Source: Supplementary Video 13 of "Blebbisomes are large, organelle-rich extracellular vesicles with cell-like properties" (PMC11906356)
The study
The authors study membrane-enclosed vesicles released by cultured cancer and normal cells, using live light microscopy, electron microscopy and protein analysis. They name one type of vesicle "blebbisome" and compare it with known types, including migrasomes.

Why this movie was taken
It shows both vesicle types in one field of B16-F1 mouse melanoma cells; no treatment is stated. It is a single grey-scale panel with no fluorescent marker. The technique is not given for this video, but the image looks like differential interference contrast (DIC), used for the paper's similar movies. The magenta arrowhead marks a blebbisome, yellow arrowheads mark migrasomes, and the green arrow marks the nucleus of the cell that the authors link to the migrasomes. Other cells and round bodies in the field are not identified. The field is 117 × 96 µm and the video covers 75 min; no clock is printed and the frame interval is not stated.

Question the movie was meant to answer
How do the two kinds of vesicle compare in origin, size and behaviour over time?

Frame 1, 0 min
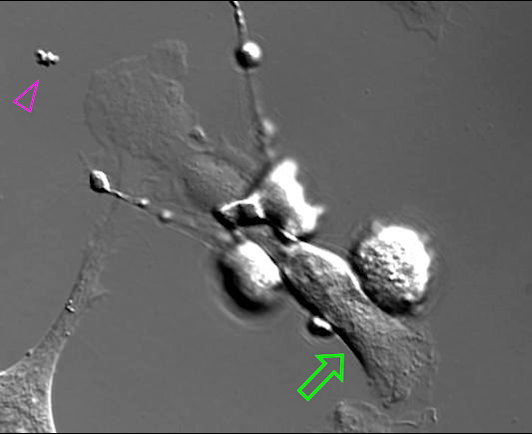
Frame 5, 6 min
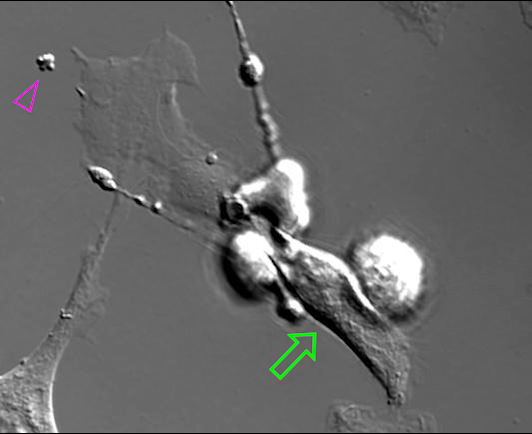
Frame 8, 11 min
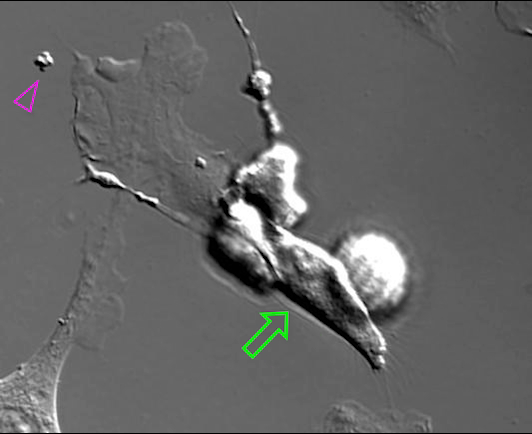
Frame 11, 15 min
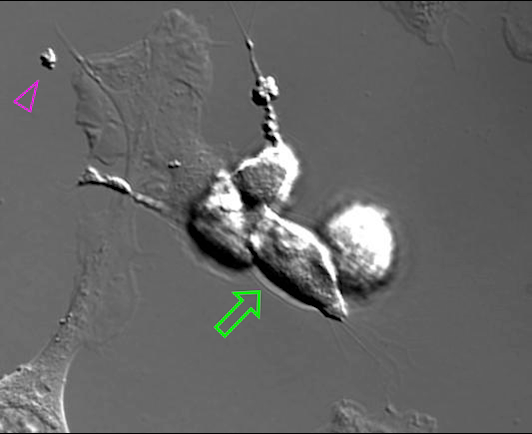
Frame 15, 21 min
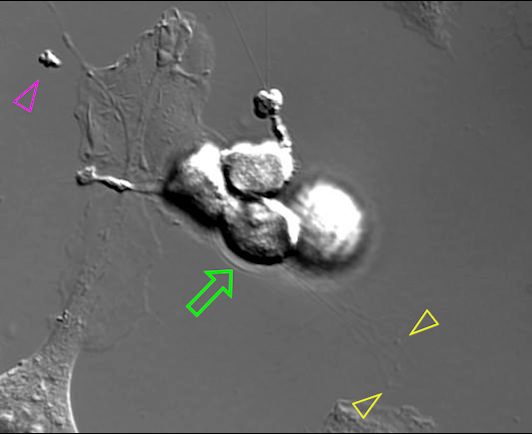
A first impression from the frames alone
A tethered tail swelling becomes lobed like a blebbisome, turns smooth again and is apparently taken back. Seen: a single smooth bead at 0-6 min becomes multi-lobed by 15 min, stays lobed at 21-26 min on a shortening stalk, is a smooth oval at 30 min and a knob at 36 min, and is not distinct at 40 min. Its size and lobing at 15-26 min resemble the marked blebbisome. Inference: a tail compartment may enter a blebbing state while still attached, making it an aborted or reversible blebbisome precursor, with the outcome set by whether the stalk breaks. The notes treat the lobing and absorption, but not the smooth-lobed-smooth switch as a change of state.

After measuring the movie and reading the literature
Lumpy swelling on a retracting cell tail
In one melanoma cell (1 of 1 followed), a swelling on the tail became lumpy as the tail shortened and was then drawn up to the cell and lost from view, but the film is too slow, and out of focus where the swelling looks smooth, to show that it started and stopped blebbing.

Cells pulling in their tails can collect cytoplasm in swellings, some of which are left behind as vesicles. Did one unmarked swelling in this melanoma movie switch blebbing on and off while attached? The deciding tests, imaging every few seconds in several planes with actin and myosin markers, cannot be run on this file.

What is seen is one swelling on one tail. It is a smooth bead at frame 1, lobed at frames 11 and 15, a smooth oval at frame 21, a knob at frame 25 and not distinct at frame 28. The file contains only 14 different images, 5-6 min apart, so each state is one or a few snapshots. Lumpiness builds gradually from frames 5-8. Texture falls in the blebbisome's range in 1 of 8 snapshots, and the outline stays less lobed than the blebbisome's by solidity. The likeness is therefore partial.

The return to smoothness is weakest. Frames 1 and 21 show out-of-focus rings, and blurring the lobed images lowers their texture to the same level. Blur does not turn frames 11 and 15 into the bead of frame 1, so a change from round to lobed is likely real; the change back is uncertain.

Lobed need not mean blebbing. One blebbisome in Video 1 mostly loses its lobe pattern in 1-1.5 min, faster than this movie can follow. The tail is pearled and shortens, and a second tail crowds its beads similarly, so crowding is the favoured, untested cause. Nearly constant area at frames 1-15 speaks against simple addition of pearls, and the lobe change at frames 11-15 is as large as the blebbisome's; both keep blebbing open.

The full sequence recurs in 0 of 5 other movies opened. One future blebbisome in Video 4 is lobed while still tethered, then released. One fibroblast tail swelling in Video 5 looks lumpy, round and lumpy again while attached, also at slow sampling.

The source paper reports the tethered route and release by severing, and counts only productive retractions; retrieval was not found in the passages and figures read. The nearest opened precedent is Dictyostelium, where the pinched-off half without a nucleus blebs and stops on rejoining. Migrasome swellings can also shrink back. What would be new is reversible blebbing in a retracting tail, which this movie does not establish.

Verdict: a partly confirmed shape sequence in one cell, cause unknown, most simply ordinary tail retraction.

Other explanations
1. Local blebbing of a tethered compartment (about 25%). For: constant area; lobe change at frames 11-15 like the blebbisome's (0.56 against 0.58-0.74); in Video 4 one future blebbisome is lobed while its tether persists. Against: outline solidity nearer to smooth than the blebbisome's; texture in the blebbisome range at 1 of 8 snapshots; early images are much more alike (0.89 and 0.87 for frames 1-5 and 5-8), later ones 0.70, 0.72 and 0.77. Untestable here: in Video 1, one blebbisome filmed every 5 s, lobe pattern is mostly lost in 1-1.5 min (correlation 0.977 at 5 s, 0.73 at 60 s, 0.69 at 90 s), so images 5-6 min apart cannot show a bleb cycle.
2. Focus and clipping account for the whole change (about 10%). For: rings at frames 1 and 21, blur test. Against: frames 11 and 15 are lobed and blur does not make them frame 1.
3. Other (about 10%), including the swelling detaching or slipping behind the cell at frames 25-28. No released body is seen nearby, but fusion with the cell is not shown either.

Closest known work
Nearest opened: PMC4552846. In Dictyostelium, pressing a microneedle across a cell makes the half without a nucleus bleb, and blebbing stops when the halves rejoin. Same idea: reversible blebbing in a cell part that is still joined. Different: imposed, other organism, not a tail, with markers.
PMC11906356 (source, opened): same cell line, nanotube-tethered route; the reported compartments are released.
PMC9950420 (opened): retraction-fibre swellings can grow and shrink back; pearling by tension. Different: migrasomes, no lobed state, no return with a retracting tail.
PMC12905855 (opened by keyword): review; no aborted or reversible blebbisome in the passages returned. PMC12540046: not opened.
Left as possibly new: only the unproved idea that a tail compartment blebs and is then taken back. Nine searches found no such report, but they covered tail pearling poorly.

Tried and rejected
Drift check: withdrawn as evidence, because both patches contained drawn arrowheads fixed in the image, so near-zero shifts may reflect the overlay. By eye the migrasomes keep their place; drift would not create lobes in any case.
Nearby lamella sharpness as a focus reference: rejected, the lamella itself changed.
Solidity: smoothing of the mask lowers its sensitivity, but it did separate the blebbisome, so it is kept as evidence against a close likeness.
Aligned correlation: cannot separate blebbing from rotation or crowding.
Bleb-cycle test in the main movie: impossible at this interval.
Video 4 bead on the cell side of the cable, frames 45-55: mostly compact and smooth, not seen to be absorbed in those frames; not a repeat.

